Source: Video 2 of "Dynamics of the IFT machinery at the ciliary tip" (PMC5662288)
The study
The authors image intraflagellar transport (IFT) trains and their motors in flagella of the living green alga Chlamydomonas reinhardtii, using a bleaching method (PhotoGate) that limits how many fluorescent trains are in a flagellum, to study what happens at the tip.

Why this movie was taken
Many trains crowd the tip, so single ones cannot be followed by conventional imaging. A pf18 IFT27-GFP cell (paralysed flagella, stuck to glass) is filmed by total internal reflection fluorescence; the white signal is GFP on IFT27, a core subunit of IFT complex B. A laser bleaches the distal half of the right-hand flagellum. The gate beam near its base is then switched off to admit one fluorescent train, and afterwards pulsed (0.2 s every 1 s) to bleach later arrivals. Single panel. Red borders mark pre-bleaching frames, a red line the gate position; cyan arrows mark anterograde (tipward) and magenta arrows retrograde (baseward) particles. Recorded at 10 frames/s, played in real time; gate-on frames are removed, so time is not continuous. No clock. Scale bar 3 µm.

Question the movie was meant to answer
How does the fluorescent signal from one admitted train behave in the flagellum, particularly at the tip?

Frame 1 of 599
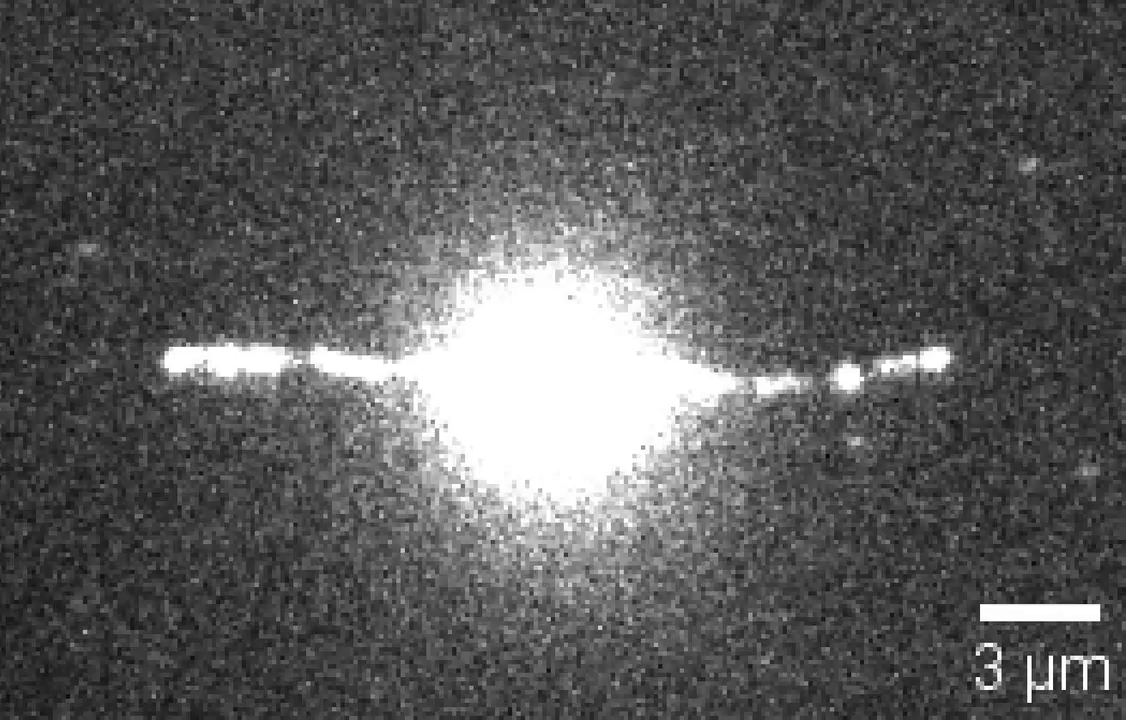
This living Chlamydomonas cell carries two flagella whose assembly and upkeep depend on intraflagellar transport. From other work, kinesin-2 hauls trains of IFT-A and IFT-B complexes, with cargo such as tubulin, from the base to the tip along the axonemal microtubule doublets. There the trains are remodelled, and dynein-1b carries the material back. The pf18 mutation paralyses beating but leaves IFT running, so the flagella can lie still on the glass. IFT27-GFP reports where IFT-B is, but not the motors or cargo directly.

At this moment both flagella are loaded with IFT-B. Discrete bright spots and merged stretches line each one, consistent with several trains in transit, though a single frame cannot tell tipward from baseward ones. Both tips are bright, as expected where arriving trains pause and turn around. The cell body is saturated, probably from its large IFT27-GFP pool plus autofluorescence, and its glare hides the flagellar bases.

The distal half of the right flagellum still holds its fluorescence, so it has not yet been bleached. With this many labelled complexes at the tip, no one train's fate can be followed. Admitting a single fluorescent train into a darkened flagellum will test whether its IFT-B stays together, waits, or splits before returning.

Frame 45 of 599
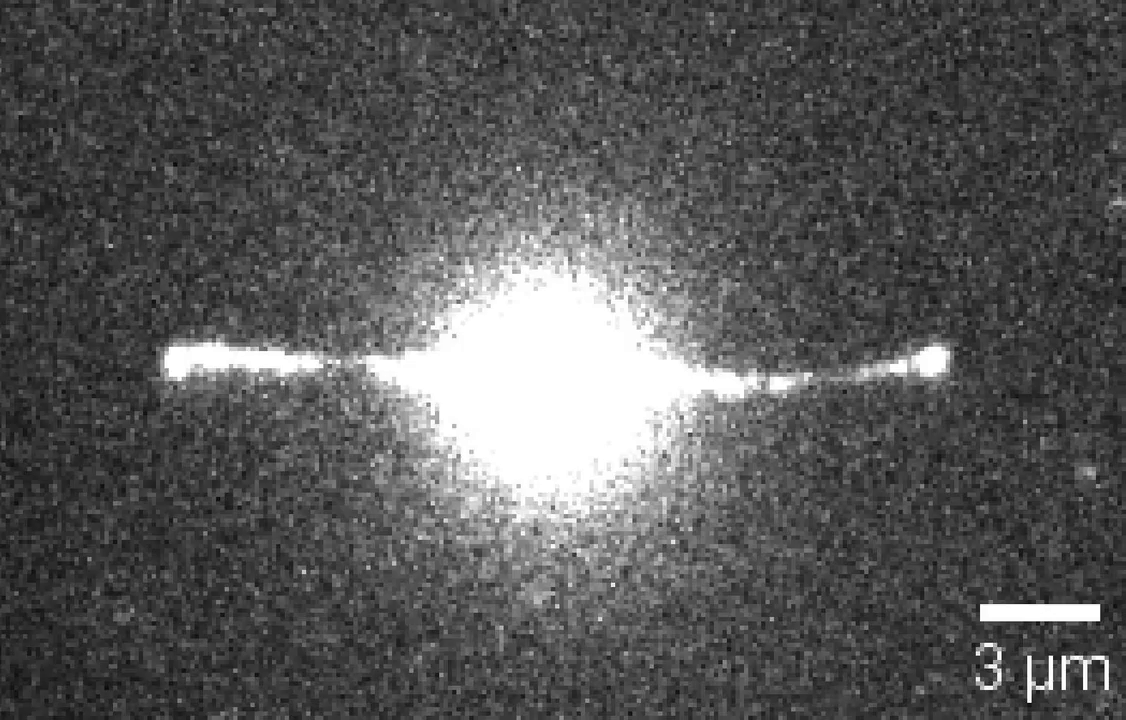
IFT-B is running both ways in the right flagellum. The compact bright IFT27-GFP spot seen at frame 1 separates within a few frames into two. One advances about 1.8 µm tipward and merges with the tip signal by about frame 42. The other leaves the same place toward the base, covering roughly 1.1 µm between frames 9 and 24 before joining the bright proximal label. The spot at frame 1 was therefore probably an outbound and an inbound train passing each other, presumably on kinesin-2 and dynein-1b, although the motors are unseen.

Each recorded image fills three frames of the file, so 30 frames are one second. The outbound train then moves at about 1.3 µm/s and the inbound one at about 2 µm/s, both somewhat below usual *Chlamydomonas* values (about 2.1 µm/s outbound and 3.6 µm/s inbound for another IFT-B protein, PMC7652414) but not abnormal.

As the two diverge, the middle of the flagellum is left only faintly labelled, while IFT-B stays bright near the base and at the tip. Gate bleaching would have removed the tip signal too. The left flagellum has a similar sparse stretch near its base, consistent with irregular train entry.

The tip stays bright throughout, so incoming IFT-B joins an existing pool and cannot be followed out again.

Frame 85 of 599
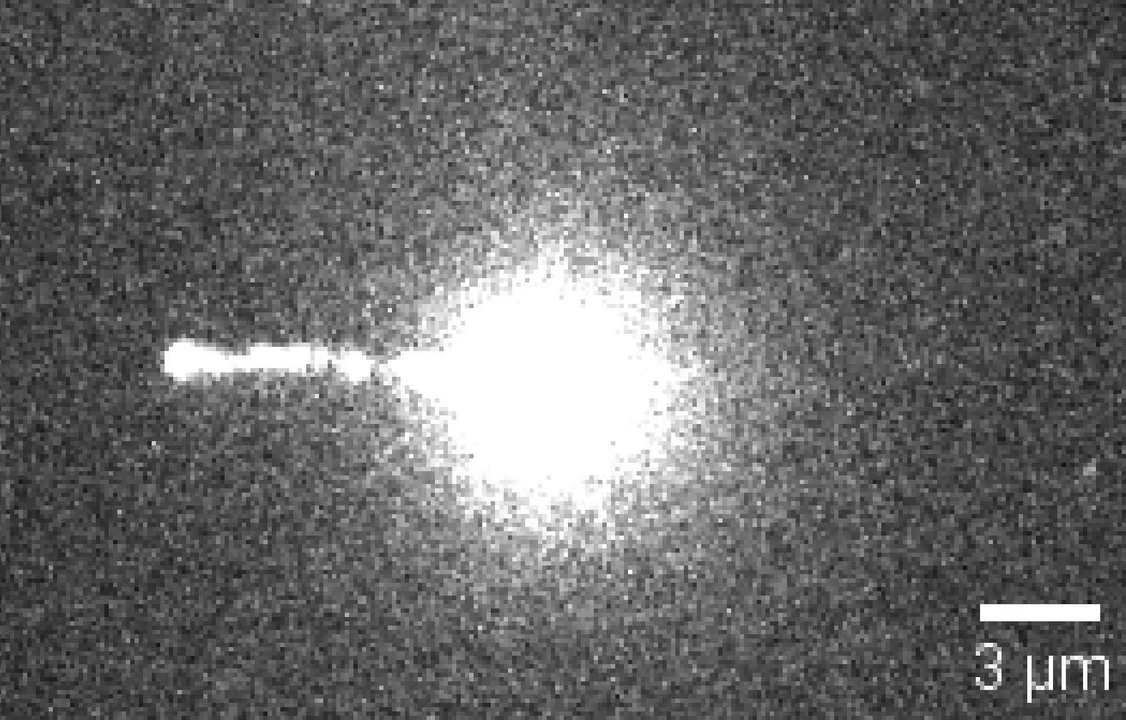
The right flagellum has lost its visible IFT27-GFP along the whole exposed length, tip pool included, because the laser has bleached it. Frames 48–83 are the bleaching itself: one wholly saturated image, labelled pre-bleaching by the authors, so neither flagellum can be seen during it. Bleaching destroys fluorescence but should leave the IFT-B complexes in place, so unlabelled trains are probably still running and turning around there. The proximal stretch is dark as well, which fits the gate near the base bleaching trains as they enter. Detachment of the flagellum from the glass could also darken it, but a fluorescent train later running along the same path would argue against that.

The left flagellum serves as an internal control. Its tip is still bright, and its IFT-B has been redistributed: the sparse stretch near the base now holds bright label. IFT therefore continues in this cell, and the loss is local. The saturated stretch is a single held image, so the time between the last labelled frame and this one is unknown. With the old tip pool silenced, the next fluorescent train to enter the right flagellum can be followed alone.

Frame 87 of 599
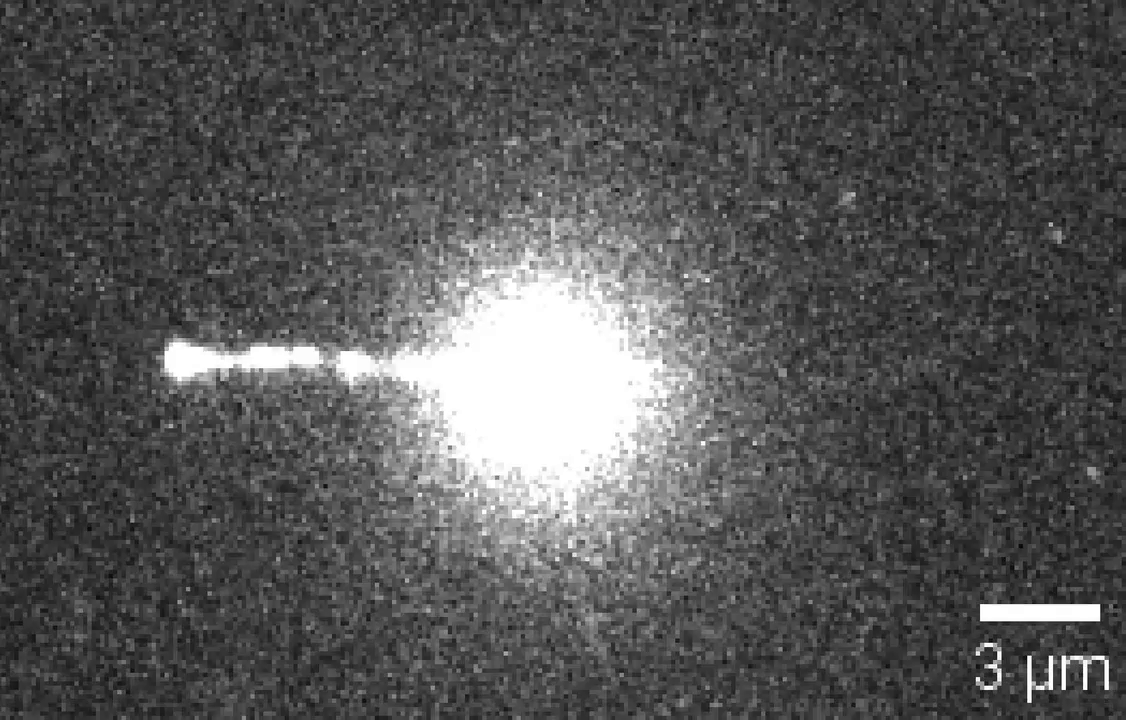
The right flagellum still shows no labelled train, so no IFT-B that escaped bleaching is yet visible on its way to the tip. Unlabelled IFT probably continues there, but this movie cannot show it.

The glare around the cell body has shrunk and the background has dimmed over the whole field. A change this broad and abrupt fits a drop in scattered light or autofluorescence, perhaps as the gate beam goes off, rather than IFT27 leaving the cell. The smaller halo exposes more of the proximal right flagellum, and that is dark too. A slight bulge of signal remains at the cell margin facing this flagellum, possibly IFT-B near the base, but saturation prevents telling it from the cell body.

The left flagellum keeps its bright tip and nearly the same distribution of IFT-B, its spots merely clearer against the darker background. Two frames are too few to assign them a direction.

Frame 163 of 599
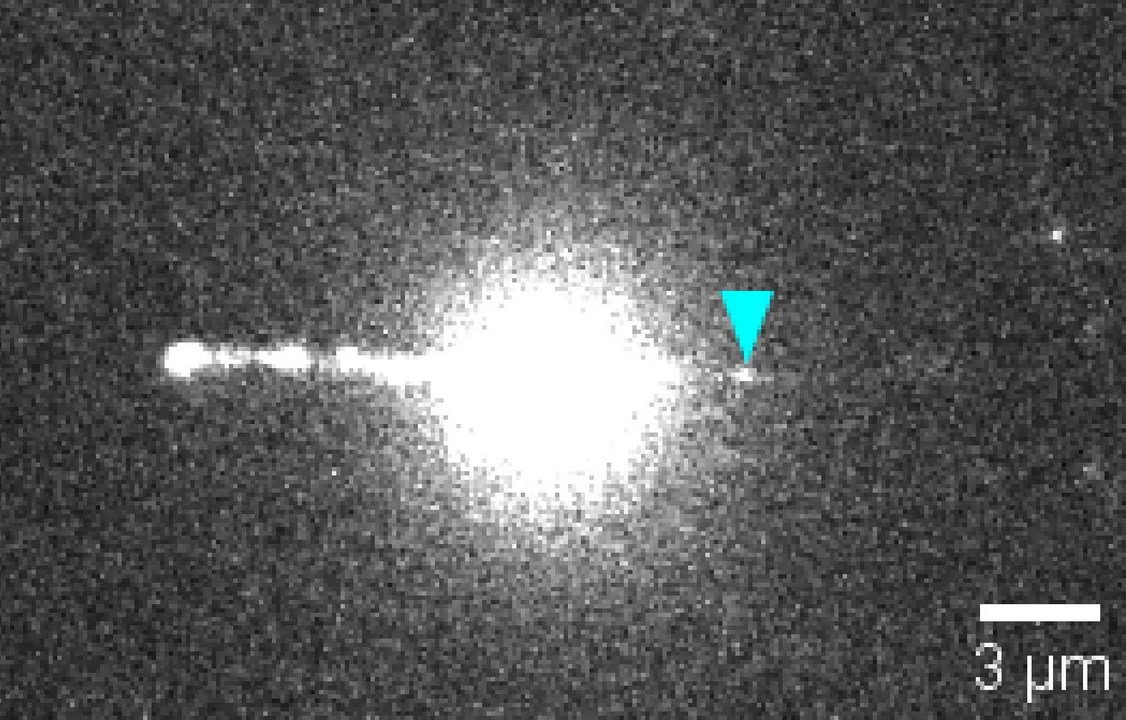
The right flagellum has admitted an IFT train that still carries fluorescent IFT27. A compact spot now stands clear of the cell-body glare in the proximal flagellum, on the path the labelled trains followed before bleaching. That argues against detachment from the glass as the cause of the earlier darkness: the track is in place and IFT is running on it.

The bulge of signal at the cell margin projects further in some frames, around 112 and 125, fitting IFT-B near the flagellar base, probably trains preparing to enter or entering. The authors' anterograde marker then moves about 1.2 µm tipward between frames 138 and 163, presumably following a kinesin-2-driven train. Those frames span about 0.8 s, so it travels at roughly 1.4 µm/s, close to the outbound train seen before bleaching and somewhat below the usual anterograde speed. The spot is barely visible around frame 150, so its continuity is uncertain.

The tip ahead shows no clear labelled pool, so this train's arrival should be distinguishable. In the left flagellum, IFT-B keeps redistributing behind a persistently bright tip.

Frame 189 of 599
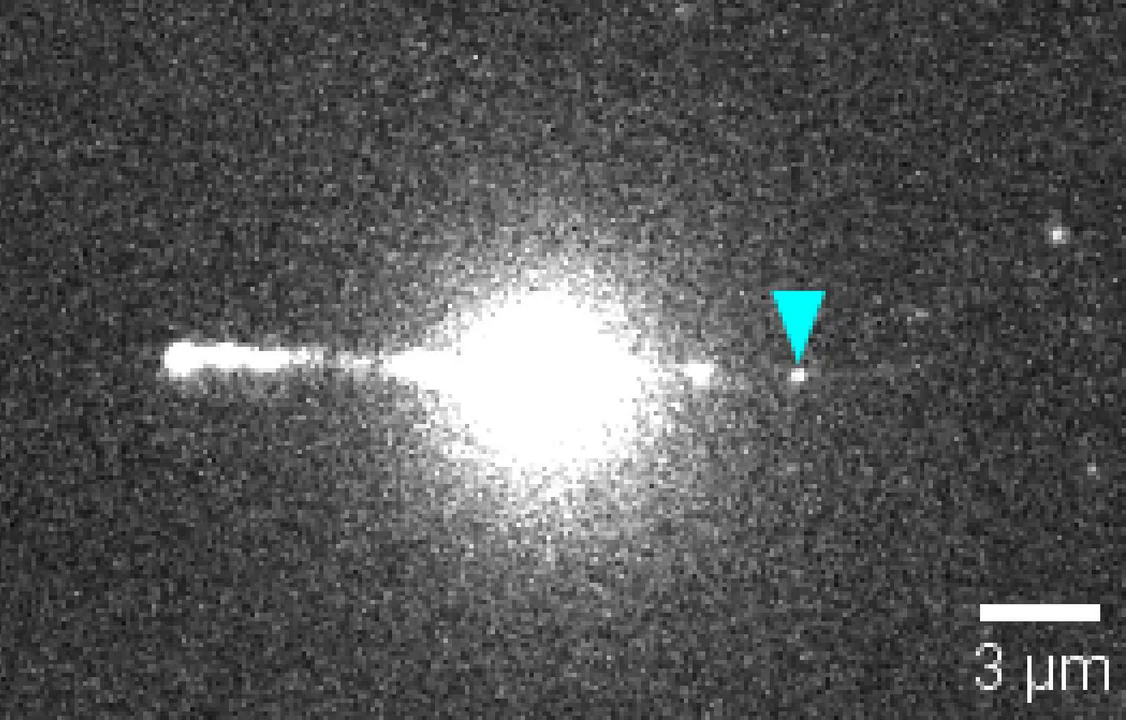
The admitted IFT train keeps travelling tipward in the right flagellum, presumably on kinesin-2, having moved about 1.3 µm further at an average of roughly 1.5 µm/s, with little progress at first and most of it later. Its IFT27-GFP flickers: it dims sharply at least twice, then returns farther along the same path. Blinking of a few unbleached GFPs, or small changes in distance from the glass, would explain this better than repeated loss of IFT-B.

A second, brighter patch of IFT27-GFP now stands clear at the base, after bulging from the cell margin. Its centre has crept outward by about 0.6 µm, so another train is probably entering. Retreating glare also helps expose it, so its speed here is uncertain; the gate may yet bleach it.

In the left flagellum, a bright cluster also shifts tipward and merges with label near the tip, at about 1.2 µm/s. Outbound trains in the two flagella therefore run at similar speeds, so the admitted train is not unusually slow for this cell.

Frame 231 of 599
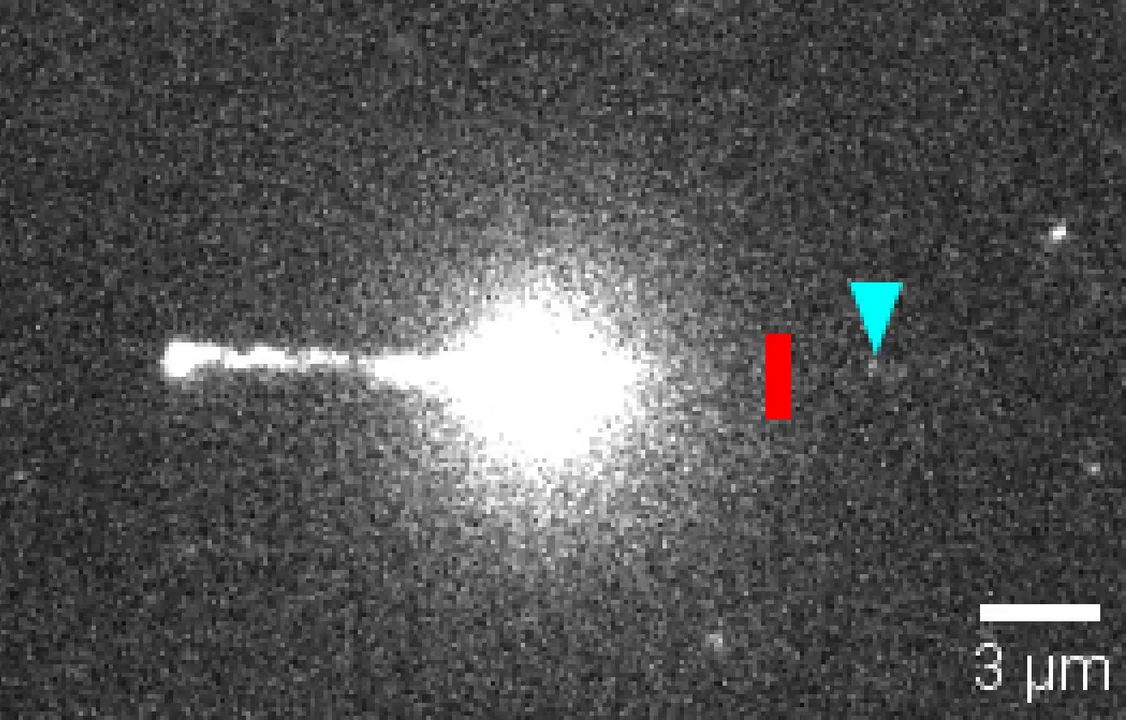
The right flagellum now carries two labelled IFT trains, and the gate probably silences the second. The patch at the base proves to be a compact, moving train: it advances about 1.4 µm toward the gate by frame 224, at about 1.4 µm/s, and is gone from the very next image, frame 225. Bleaching fits best, because that image has the raised background of a gate pulse and the train was then at the gate's edge. The gate marker could still hide the spot; its failure to emerge distally would settle this. The train itself should continue, unlabelled.

The admitted train was already past the gate when the gate was marked, so it escapes. The authors' marker follows it about 2 µm further at a steady ~1.4 µm/s, though its IFT27-GFP is faint and intermittent. The second train's matching speed suggests that both are ordinary outbound trains on kinesin-2. They run about 1.6 s apart.

No labelled tip pool is evident ahead. In the left flagellum, clusters separate and redistribute behind a bright tip, so IFT continues there.

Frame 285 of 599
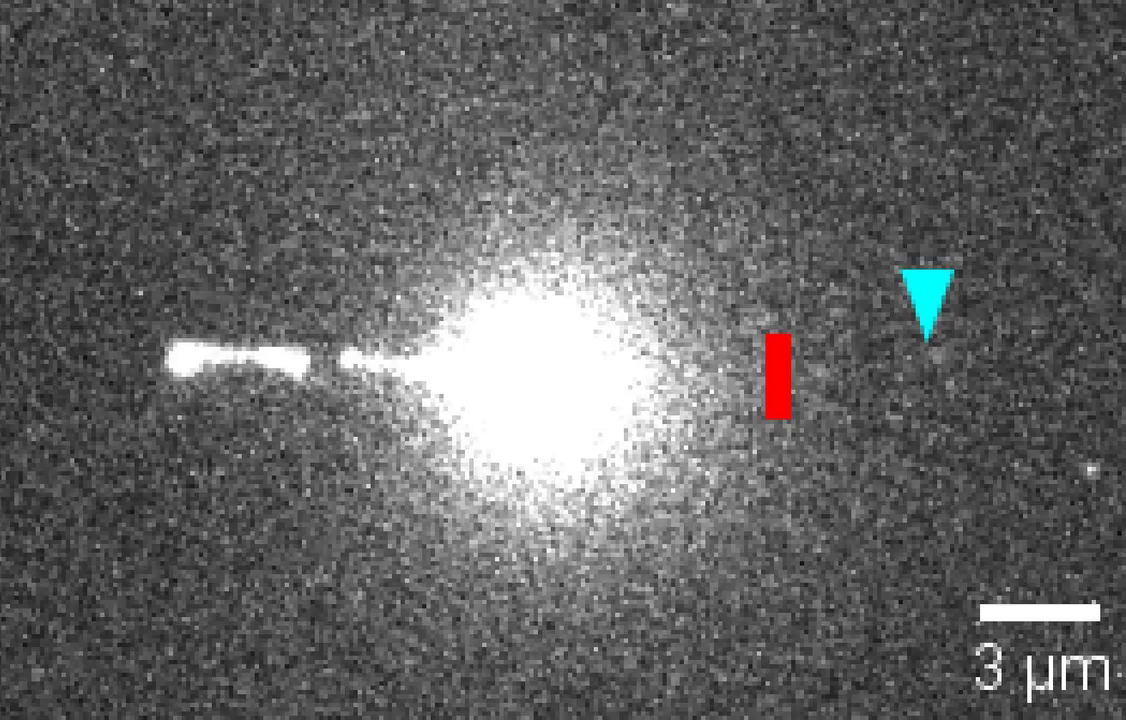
The admitted IFT train has probably reached the flagellar tip and stopped there. Its IFT27-GFP stays one compact spot as it advances about 1.4 µm by frame 267, at roughly 1.2 µm/s. It then makes no clear progress for about 0.6 s. It has stopped within about 0.2 µm of where the bright tip pool sat before bleaching, so this is very likely the end of the track.

The spot's bright recovery around frames 243–258 confirms that earlier dimming was not loss of IFT-B. After arrival it almost vanishes, returning only as a faint patch. Train disassembly at the tip could spread the label, but blinking, bleaching or lift from the glass would look the same.

No second spot has emerged beyond the gate, which strengthens the case that the following train was bleached. No retrograde particle is visible. In the left flagellum, clusters keep redistributing, so IFT continues.

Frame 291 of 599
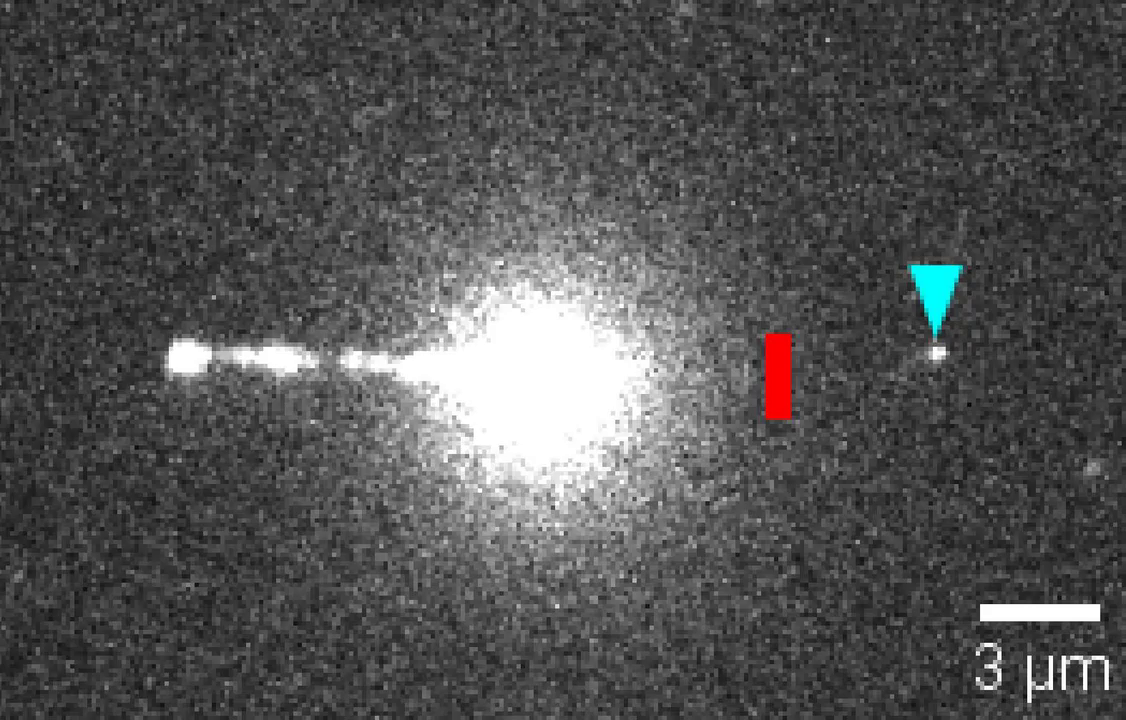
The admitted train's IFT-B is still held together at the right flagellar tip. Its IFT27-GFP returns as one compact, bright spot by frame 291, essentially where the faint patch lay. The earlier fading was therefore probably not the label dispersing as the train came apart. Blinking, a brief lift from the glass or masking by the brighter background remain possible, and the background does drop as the spot returns. The material is probably waiting at the tip while kinesin-2-driven transport gives way to dynein-1b-driven return, but IFT-B staying together does not show whether the motors or IFT-A have separated. No retrograde particle is visible yet.

Frames 285–290 show one image held across a gate pulse, while the marker still shifts. Such holds take the place of the deleted gate frames, one pulse each second, so the clock keeps running. The stop since frame 267 is about 0.8 s, but the position inside each 0.2 s hold is not recorded. In the left flagellum, the mid-length IFT-B cluster has changed shape by frame 291, so IFT continues there.

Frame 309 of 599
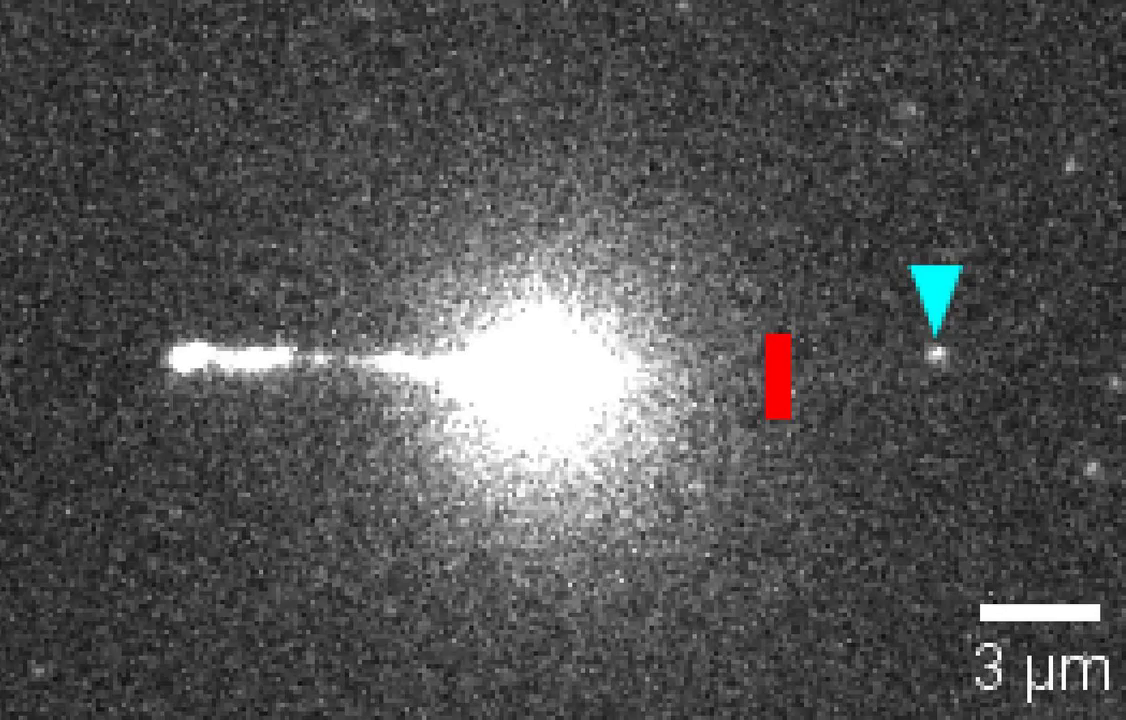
The admitted train's IFT-B is still parked at the right flagellar tip, with no sign of return. Its IFT27-GFP stays in one spot while dimming and recovering, faintest around frames 294 and 306 and clear again at 309. The dimming comes and goes without a matching change in background, so GFP blinking or slight movement away from the glass fits better than masking by glare or loss of IFT-B. Counted from frame 267, the wait is now about 1.4 s. Holding position this long, after steady travel at over 1 µm/s, strengthens the case that this is the end of the track, where the train is probably being remodelled for dynein-1b. Any splitting within the spot would be too small to resolve.

In the left flagellum, the mid-length IFT-B cluster shifts about 0.5 µm tipward while the tip label extends toward it, until the two merge. The extension could be IFT-B starting back, but the crowded tip hides which train it came from.

